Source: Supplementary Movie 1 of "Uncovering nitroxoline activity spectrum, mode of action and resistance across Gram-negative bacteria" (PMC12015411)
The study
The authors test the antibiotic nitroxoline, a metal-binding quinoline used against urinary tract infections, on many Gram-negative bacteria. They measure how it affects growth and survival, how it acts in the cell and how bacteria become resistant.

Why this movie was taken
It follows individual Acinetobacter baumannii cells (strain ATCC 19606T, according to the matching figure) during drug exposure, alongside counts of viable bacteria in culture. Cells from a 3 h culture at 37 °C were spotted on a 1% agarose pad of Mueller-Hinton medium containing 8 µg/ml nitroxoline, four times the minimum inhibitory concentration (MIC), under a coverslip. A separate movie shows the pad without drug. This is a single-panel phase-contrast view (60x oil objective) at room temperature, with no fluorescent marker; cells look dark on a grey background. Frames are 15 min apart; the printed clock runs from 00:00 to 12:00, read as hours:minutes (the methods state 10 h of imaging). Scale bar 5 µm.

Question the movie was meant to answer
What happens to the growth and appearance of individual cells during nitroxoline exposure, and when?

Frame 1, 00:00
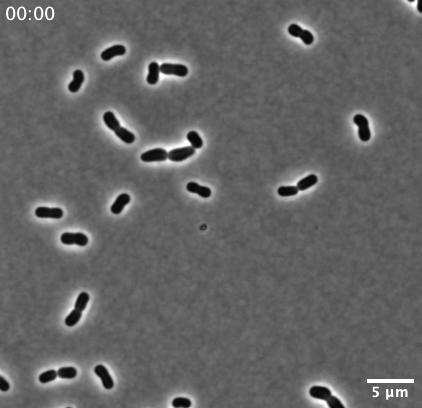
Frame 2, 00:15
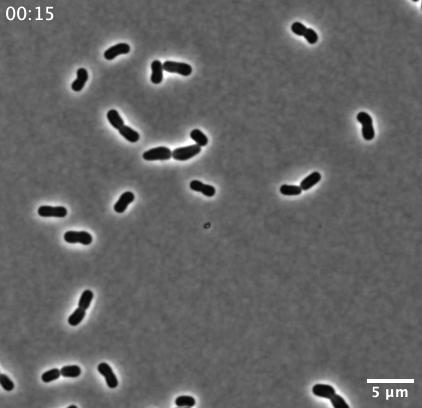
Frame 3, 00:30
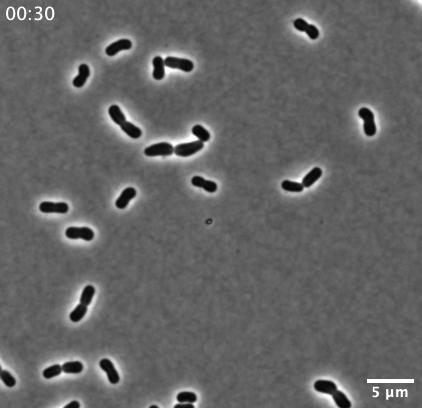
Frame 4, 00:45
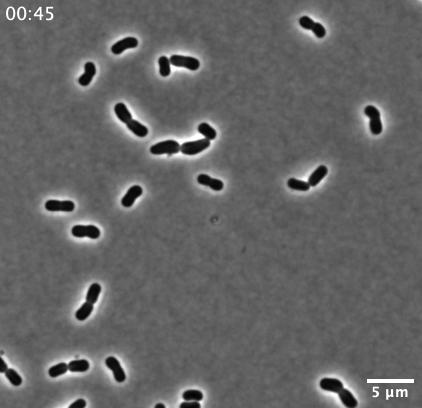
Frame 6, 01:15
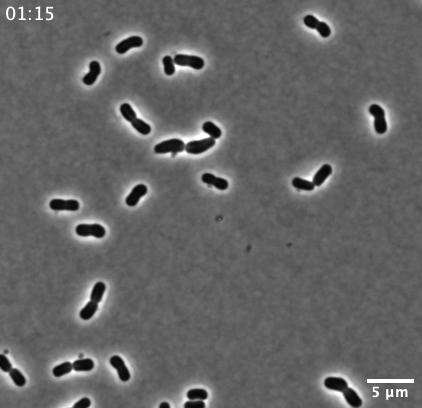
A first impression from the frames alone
The initially palest, most misshapen pair lengthens most and turns jagged instead of dying. Seen: this pair starts slightly paler and tapered. It lengthens by roughly 45% (earlier notes), becomes thinner, kinked and mottled by about 03:00, and stays phase-dark to 12:00, while most rods gain 10-30%. Inference: three readings remain. Wall insertion may continue without width control. The existing envelope may be redistributed as the cell thins, with little volume gain. Or rigid deposits may roughen and extend the outline. A pre-existing cell state that tolerates metal disruption would be the most novel reading.

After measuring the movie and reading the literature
Misshapen bacterial pair lengthens and buckles under drug
Two joined, oddly shaped bacteria lengthened by about 40-50% under an antibiotic, partly by early growth like their neighbours and partly by narrowing and bending in the middle, and a normal-looking neighbour later did a milder version, so nothing suggests that odd-looking cells tolerate the drug better.

What could not be tested comes first: there is no label, viability stain or second field, so the cause of the shape change and any tolerance remain open.

The tapered pair does change shape, but the story attached to it weakens on measurement. At the start the joined sisters are broad near their junction and tapered away from it; the right one is the palest body in the field, the left third. With stalks masked and drift removed, the right sister ends about 1.5 times its starting length and the left about 1.4. Cells 6 and 21 equal the left, so only one of the two sisters is the extreme.

The lengthening has distinct parts. In the first hour both sisters gain about a third in estimated volume, the top of the neighbour range. Between about 01:00 and 05:00 they lengthen by 23% and 13%, narrow by 11-13%, and change estimated volume by 1-5%. A search over all times found that combination in 3 of 18 bodies: the sisters and cell 17. Cell 17 looks ordinary at first and does it later and more weakly, turning paler and mottled. This counts against an initial misshapen state being required.

The broad end stays as wide as before; the middle narrows to the waist width of many neighbours, and the body bends, with solidity falling from 0.97 to 0.82-0.84. Net whole-movie thinning is small and depends on threshold. A stalled division waist may contribute, and some of the right sister's gain may be a tilted tip settling into focus. Deposits are unlikely as the source of length, since the smoother sister lengthens most.

Tolerance has no support. Eighteen of 20 whole bodies stay dark to 12:00, so not dying is the usual fate. Darkness is not viability: counts at this dose fall mostly after 8 h. Without the pair, neither paleness nor taper predicts elongation; with it, paleness reaches p 0.017 at one threshold of three. The other movies show no such pair by eye, but cannot test it.

The paper prints this pair in Fig. 1f and marks the left sister's protrusions as released cytoplasm; lengthening, narrowing and kinking were not found there. Filamented, wrinkled and shrunken A. baumannii are known after colistin, and leakage with lost shape after nitroxoline in enterococci. What is left is a geometric detail, in three bodies, of an illustrated damage phenotype.

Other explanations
Stalled division waist plus ordinary growth (about 15%). For: final mid-cell width 7.1-7.6 px resembles the waist many rods have. Against: solidity falls to 0.82-0.84, more than a waist; initial waist depth does not predict elongation (rho -0.04, p 0.89). Untested: septum label.
Wall insertion with lost width control (about 5%). For: volume does rise x1.5 over 12 h. Against: maximum width held; the distinctive phase adds only 1-5% volume. Untested: D-amino acid label.
Rigid deposits extending the outline (about 3%). Against: survives stalk removal, three thresholds and three length measures; the smoother sister lengthens most. Deposits may still roughen the left outline.
Imaging artefact: tilt, focus, threshold (about 5% as main cause). For: the right tip is pale early and darkens as it lengthens, so some gain may be apparent; width change depends on threshold. Against: neighbours share the focus; a 50% gain needs about 50 degrees of tilt.
Pre-existing tolerant state (about 2%). Against: one lineage; 18 of 20 whole bodies stay dark anyway; without the pair, paleness (rho 0.26, p 0.37) and taper (rho -0.23, p 0.43) do not predict elongation at threshold 62; ordinary-looking cell 17 deforms similarly. For, but weak: with the pair, paleness gives rho 0.60, p 0.017 at threshold 45, and 0.45, p 0.08 at 62.

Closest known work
Nearest: PMC11356899 (opened): A. baumannii at inhibitory colistin shows filamentation, wrinkled surface, shrunken cells and debris by SEM. Same species and kind of change; differs in drug, 30 min exposure, fixed cells, no tracking.
PMC12015411 (source, opened): the same pair, read as content release; no shape measurement.
PMC11428728 (opened): nitroxoline 8 µg/ml, 12 h, E. faecalis: loss of shape and leakage by TEM. Same drug; Gram-positive, fixed.
PMC9974482 (opened): zinc loss or PBP2 zinc-site mutation makes A. baumannii rounder; opposite direction.
PMC13753788 (opened): antibiotic or oxidative stress makes A. baumannii coccoid; elongated iscR/mrcA mutants are more sensitive, the reverse of tolerance.
PMC10714810 (abstract only): time-lapse of local cell-wall damage by a lysin.
Left as new: only the live, timed geometry in 3 bodies (lengthening with mid-cell narrowing at nearly constant estimated volume).

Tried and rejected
My first claim that no other tracked rod narrows while lengthening: true only for 01:00-05:00; the all-window search found cell 17. Deposits as the source of length. Paleness or taper as predictors: not without the pair. Initial waist as predictor. Control-movie taper: unusable, cells merge. Drift of up to about 8 x 25 px was registered. A check gave no output and was replaced by a check. Cells 7, 9, 12, 14, 17, 18 lose some frames at some thresholds through contact or splitting. Cell 14 narrows slightly (0.92-0.94) without lengthening, losing volume. Some bodies (7, 18) are unseparated pairs counted as one.

